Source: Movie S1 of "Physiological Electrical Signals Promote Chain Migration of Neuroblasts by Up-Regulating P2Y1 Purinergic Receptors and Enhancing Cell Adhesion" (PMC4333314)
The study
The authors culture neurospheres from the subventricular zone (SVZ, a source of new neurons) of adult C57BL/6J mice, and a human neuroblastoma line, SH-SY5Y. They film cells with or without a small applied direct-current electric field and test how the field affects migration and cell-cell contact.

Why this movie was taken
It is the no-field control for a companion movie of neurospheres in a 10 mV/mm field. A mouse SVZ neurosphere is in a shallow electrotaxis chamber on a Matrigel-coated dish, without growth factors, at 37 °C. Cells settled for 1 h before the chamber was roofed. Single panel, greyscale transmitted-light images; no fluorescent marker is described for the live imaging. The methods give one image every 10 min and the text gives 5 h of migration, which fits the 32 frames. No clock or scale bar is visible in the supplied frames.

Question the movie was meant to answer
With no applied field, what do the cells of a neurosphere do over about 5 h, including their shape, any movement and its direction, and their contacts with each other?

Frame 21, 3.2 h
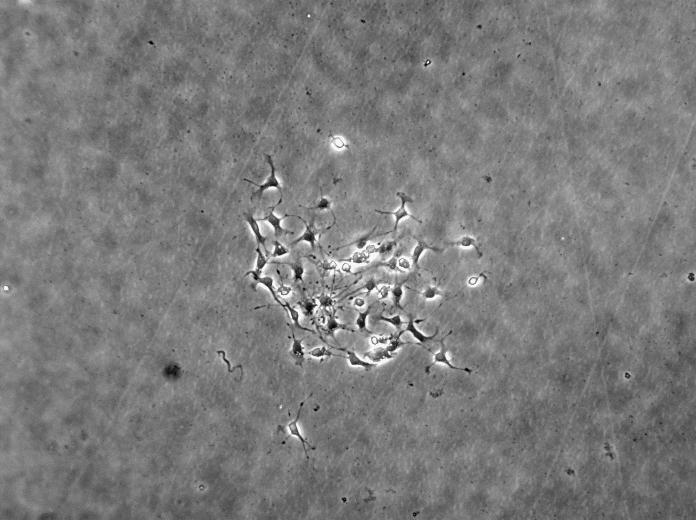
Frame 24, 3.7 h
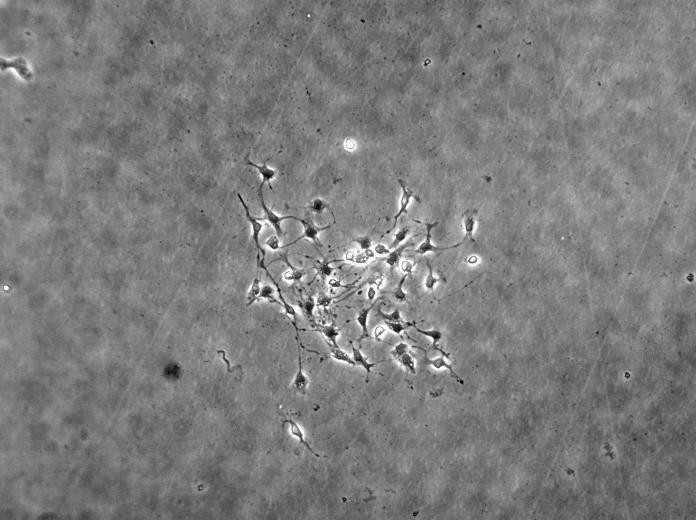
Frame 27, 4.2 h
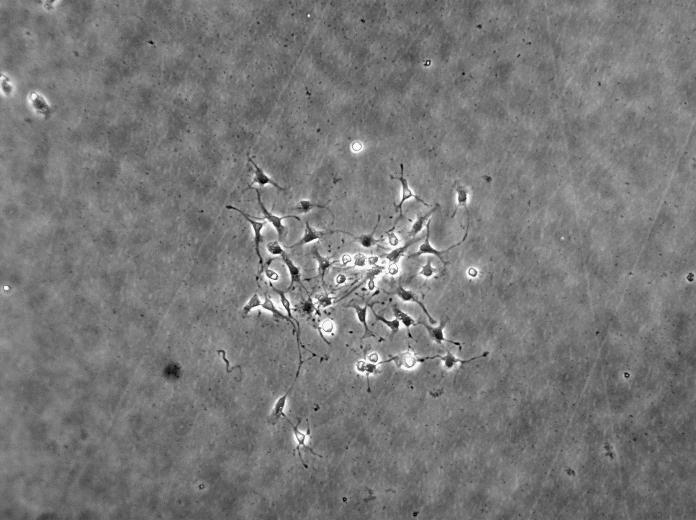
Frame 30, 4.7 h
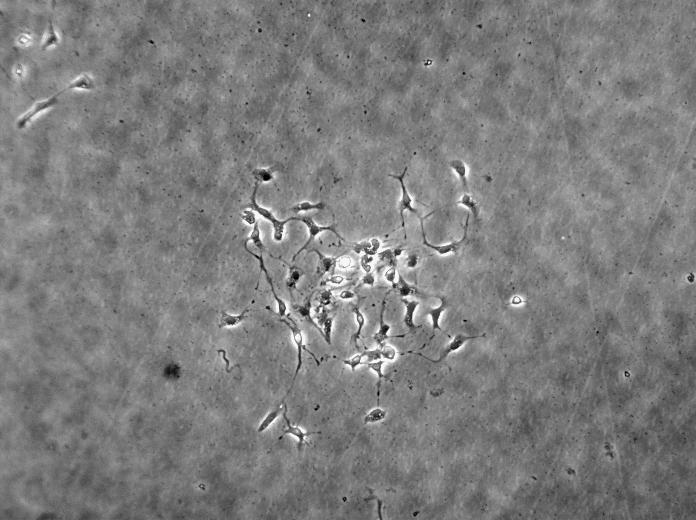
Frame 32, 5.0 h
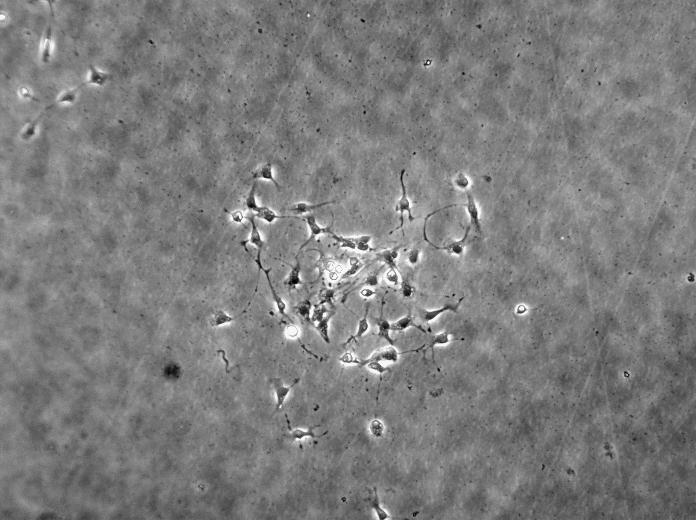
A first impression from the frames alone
Mitosis-like rounding clusters in the last hour without growth factors. Seen: several large cells become round and strongly phase-bright between about 4.2 and 5.0 h: a lower-left cell that becomes two bodies by 4.4 h, a cell in the lower row, a large core cell replaced by two smaller bodies by 5.0 h, and an arc cell still round at the end. I can resolve no comparable rounding to two cells earlier, although the early core is too crowded to exclude it. Known: cells committed to division can finish it after mitogen withdrawal. Inference: spreading may release or synchronise progenitors held before mitosis, or the laminin may promote division. Clustering by chance, or shared stress, remains possible.

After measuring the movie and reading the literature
Brain stem-cell cluster still dividing while spreading
Of four cells that round up late in the movie, one clearly and one probably splits in two while the cluster spreads without growth factors, but the movie cannot show that spreading times or triggers these divisions.

What cannot be tested comes first: nothing in this movie labels chromosomes or cell-cycle state, no unspread sphere is shown, and no in-focus no-field repeat exists among the three other movies opened. Cause and synchrony are therefore untested.

A sphere of adult mouse brain progenitors settles on Matrigel and opens into a loose network. Four named cells round up in frames 27-32. One of the four clearly divides: at the lower left a spindle in frame 26 is a sphere in 27, a touching pair in 28 and two darker, respreading bodies in 29, with a thin process kept in 27-29. One of four probably divides: a core cell is large and round in 30 and 31 and replaced by two smaller bodies in 32, near a third that was already present. The lower-row cell lies where two cells overlapped beforehand, and the arc cell is only round at the end.

Several measurements count against a stronger reading. The presumed daughters hold only about 76% and 64-74% of parental volume by cubed radii. The other two cells are no larger than a cell above the sphere that stays round in frames 22-29 without splitting. De-adhesion alone can round cells. In S2 a candidate mid-movie division proved less secure on re-measurement: it looks double in frame 20, but only one small body is clear afterwards. S6 has many round cells without a split seen in the one checked closely; S5 is out of focus.

The late timing does not stand either. Focus sharpens at frame 12, and step 29-30 is a unique jump that probably hides missing time. An apparent core pair at frame 14 has no traceable parent. Four events bunch by chance with p = 0.073 over the focused frames; over all frames p is 0.025, which favours clustering, but that treats the poorly seen early frames as countable and all four cells as divisions. Three events give 0.198 and 0.098. No clean division in frames 12-26 is the best point for the reader's idea.

The source paper describes migration and shape here, and the text and Figs 1, 2, 4 and 5 show no division analysis. Its ESM 1 was not supplied. The nearest known work, PMC9013340, films adult SEZ cells dividing without cytokines on laminin-1, with first divisions at a median 9.5 h against 9.7 h on poly-lysine.

Conclusion: one clear and one probable division in one sphere, unreported in the text read but ordinary. Release by spreading, synchrony and a laminin effect are not supported.

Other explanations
1) Spreading releases or synchronises cells held before mitosis. For: none clean in frames 12-26; p = 0.025 if all four counted over 31 frames. Against: 1 clear and 1 probable event, post hoc window, probable time gap at 29-30, poor early view. About 6%.
2) Laminin (here Matrigel) promotes division within hours. Against: first-generation median 9.5 h on laminin versus 9.7 h on poly-lysine, not significant; faster cycling appears in later generations. No uncoated control in this paper. About 3%.
3) Stress or lost adhesion rounds the cells. For: one cell above the sphere stays round in frames 22-29; S2 keeps a round cell for frames 21-33; S6 has many; partial de-adhesion of HeLa cells causes rounding like mitotic rounding. Against: two smaller bodies in cells 1 and 2. About 13% for the whole cluster; quite possible for cells 3 and 4.
4) Overlap mistaken for daughters: likely in the lower row, possible in the core (a third body is close), unlikely at the lower left.

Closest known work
PMC9013340 (opened) is nearest: adult mouse SEZ cells filmed in phase contrast every 5 min for 6 days on poly-lysine, laminin-1 or tenascin-C without cytokines. Same: adult SVZ/SEZ cells dividing without mitogen on a laminin substrate. Differs: dissociated primary cells, not plated spheres. Left as new: only that one clear and one probable division is visible in this published sphere movie.
PMC8583928 (opened in passages): review, postnatal neuroblasts divide while migrating in the RMS; in vivo.
PMC10165398 (opened in passages): interphase HeLa cells round on partial de-adhesion; same ambiguity, other cells.
PMC3166127 (opened in passages): adult subependymal spheres on Matrigel with or without field; those passages give migration, no division count.
PMC4779908 (opened in passages): review of live imaging of adult neural stem cells.
PMC2780296 (opened in passages): motility in slices.
PMC4110749 (abstract listing only): normal human ES cells that divided after plating were mainly late in the cycle; a lead.

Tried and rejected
Counting round cells by template: misses the visible frame-32 pair and fires on detached cells, so early silence is not used. Brightness over time: rejected, near-constant saturation suggests frame-wise scaling. Frames 4-15, left edge and right core: no clean split. Frames 12-14 core: two bodies of 3.0 and 3.5 px in frame 14, but no traceable single parent and both are lost by 15-16; called unresolved, not an early division. S2 frames 16-22: called probable at first, now possible; rim fits in frames 20-22 are unstable. Drift is about 4 px in total and cannot make pairs. S2 and S6 lack a jump like 29-30. S3 and S4 not opened: SH-SY5Y cells.

